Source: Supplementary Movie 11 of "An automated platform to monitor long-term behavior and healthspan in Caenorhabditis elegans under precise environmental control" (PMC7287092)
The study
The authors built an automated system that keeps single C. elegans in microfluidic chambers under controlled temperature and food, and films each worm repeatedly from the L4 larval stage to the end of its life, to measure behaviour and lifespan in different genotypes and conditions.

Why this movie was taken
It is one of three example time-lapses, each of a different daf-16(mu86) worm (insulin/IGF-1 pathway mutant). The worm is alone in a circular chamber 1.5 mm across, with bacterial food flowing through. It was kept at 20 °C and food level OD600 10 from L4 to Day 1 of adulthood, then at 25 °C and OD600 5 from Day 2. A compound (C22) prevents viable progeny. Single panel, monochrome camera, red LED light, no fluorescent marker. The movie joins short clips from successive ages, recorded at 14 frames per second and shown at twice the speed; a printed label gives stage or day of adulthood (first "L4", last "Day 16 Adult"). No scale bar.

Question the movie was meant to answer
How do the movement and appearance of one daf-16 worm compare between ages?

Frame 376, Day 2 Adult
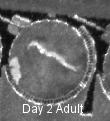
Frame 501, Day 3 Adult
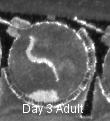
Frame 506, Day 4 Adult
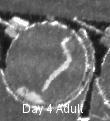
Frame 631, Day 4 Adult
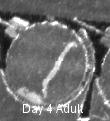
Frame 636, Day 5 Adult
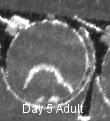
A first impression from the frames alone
The probable egg mass changes place from day to day, so it may be a daily crop and not one growing pile. Frames: the mass lies at one side of the wall on Day 2, about a quarter-turn round on Day 3, between those places on Day 4, is split in two near the Day 3 site on Day 5, and shifts again on Days 6-8. Within clips it stays put. It always occupies the same sector of the wall, which suggests a trap set by flow or gravity. Inference: eggs are either cleared and replaced each day or pushed as a cohesive clump. A rough check with a textbook egg size of about 50 by 30 micrometres and the 1.5 mm chamber makes a mass covering 4% of the area equal to about 60 eggs if one layer deep, and the Day 3 mass about twice that. Those values suit a day or so of laying better than a full brood, although layers and packing gaps are unknown. If crops turn over daily, mass area reads laying rate, peaking on Day 3 and fading by Days 5-8, not accumulation.

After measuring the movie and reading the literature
Worm's probable egg pile moves and shrinks daily
A bright clump, probably the worm's unhatched eggs, sits in a different place on most days and shrinks after the first few adult days, so material is probably being lost, but one picture a day cannot show that each clump is a fresh crop or that its size measures laying rate.

The deciding tests, following the mass between clips and counting eggs leaving, cannot be run with these files. Whether each day's mass is new or left over is therefore untested, as are its composition and the cause of its loss.

Worms in this device receive C22, so their eggs do not hatch, and a residue of dead eggs is expected. The first reader saw that the residue in a daf-16 worm changes place daily and proposed a daily crop.

The observation holds. The mass covers 0.6% of the chamber on Day 1, 3.5% on Day 2, 5.4% on Day 3, 3.5% on Day 4, 1.6% on Day 5 and 0.4-1.2% on Days 6-9. It moves 38 pixels, 0.7 mm, from Day 2 to Day 3 after frame registration, and the old site is empty. Within clips it is still.

It repeats in 5 of 5 other movies opened. In the five worms measured, 22 of 29 day-to-day pairs moved more than 10 pixels.

The interpretation is only partly supported. Area and summed brightness both fall after the peak in 5 of 5 measured worms, so a pile that only grows is very unlikely. Full daily turnover is not shown. In one Movie 1 clip a free clump shifts about 10 pixels in seconds, touching the worm, with no frame drift, so moving does not imply replacement; that is one event, and it does not account for shifts of up to 73 pixels. Three of 29 pairs kept both place and nearly the same area, and a daf-2 worm kept 364-420 pixels from Day 2 to Day 5. Against my reading, most pairs did move, which full replacement would also produce. Pulses are hourly, not daily, and none was identified in a clip, so flow as the driver is inference. Eggs with weak shells may also break down. Area is best read as laying minus loss.

Egg identity is likely, not proven: an egg is under three pixels long. The main worm's peak on Day 3 is later than the usual rate peak on the second adult day.

The source shows such masses unlabelled in Fig. 1c and in Peer Review Figure 1c-e on Days 3, 4 and 6. Figs 2, 3, 6 and Supplementary Fig. 4 plot worm movement and lifespan. Nothing I found measures the mass. The nearest work opened is a review describing larvae counted at a chamber outlet; NemaLife washes eggs out daily.

What remains new is small: the daily place and size of a retained residue. It is real, mostly ordinary, and could become useful if the half-hourly recordings gave a clearance rate.

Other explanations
1. Daily crops fully cleared and replaced, area = laying rate: about 15%. For: 22 of 29 pairs moved and old sites empty; areas rise and fall like a laying curve. Against: pulses are hourly, not daily; 3 of 29 pairs kept place (6 px or less) and nearly kept area (Movie 10 D7-D8 0.9 px, 57 and 57 px; Movie 12 D6-D7 4 px, x0.82; Movie 13 D2-D3 4 px, x1.15), and Movie 13 is flat D2-D5. These do not exclude coincident refilling.
2. One pile that never loses material: about 3%. Area and summed brightness both fall in 5 of 5 measured worms; only dense compaction could hide it.
3. Egg breakdown in place as the main loss (C22 impairs eggshell integrity): about 30% as major contributor, compatible with the best explanation, not separable here.
4. Bacterial aggregate: about 10%. Against: the main mass is nearly gone by D9 while general haze rises about D12 on. No test of composition was possible.
5. Drift, display or splice artefact: under 2%. Clips are different days by design; moves remain after registration.

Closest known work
Nearest opened: PMC6930626 (review), describing Li et al. 2015 (not opened): L1 larvae flushed from single-worm chambers are counted at the outlet, with longer reproduction in daf-2. Same: reproduction read from a flow chamber. Differs: hatched larvae counted, not area of retained eggs.
PMC7530743 NemaLife (opened): eggs and larvae washed out daily through sieve channels; manual, checked clearance.
PMC10544340 (opened): C22 impairs eggshells and stops hatching; on plates.
PMC8664432 (opened): laying fastest on second day of adulthood, about 90% in three days. The D3 peak in the main worm is later than that; hold-over, day labels and temperature shift could each account for it.
PMC7287092 (source, opened): same device, mass not measured.
Left as new: only the day-by-day place and area of the retained mass in these worms.

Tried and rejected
Automatic circle fits varied from 38 to 46 px and cut or added wall; replaced by fixed radius and hand windows. Egg number from area rejected: depth and packing unknown; at plausible packing and one to three layers the D3 mass could hold about 65-195 eggs (inference), so partial crop and large share of brood both fit. 'Always the same sector' holds in the main movie (about 93-167 degrees) but not in general: Movie 10 D6 is at the right wall and Movie 1 D2 and D4 masses lie off the wall. Movie 1 frames 337-367 not used, worm touching. Movie 1 daily area not quantified: worm overlaps the mass on D3. Windows were placed by hand, so small late masses (under about 60 px) are least reliable. Some Movie 4 windows adjoin the worm.

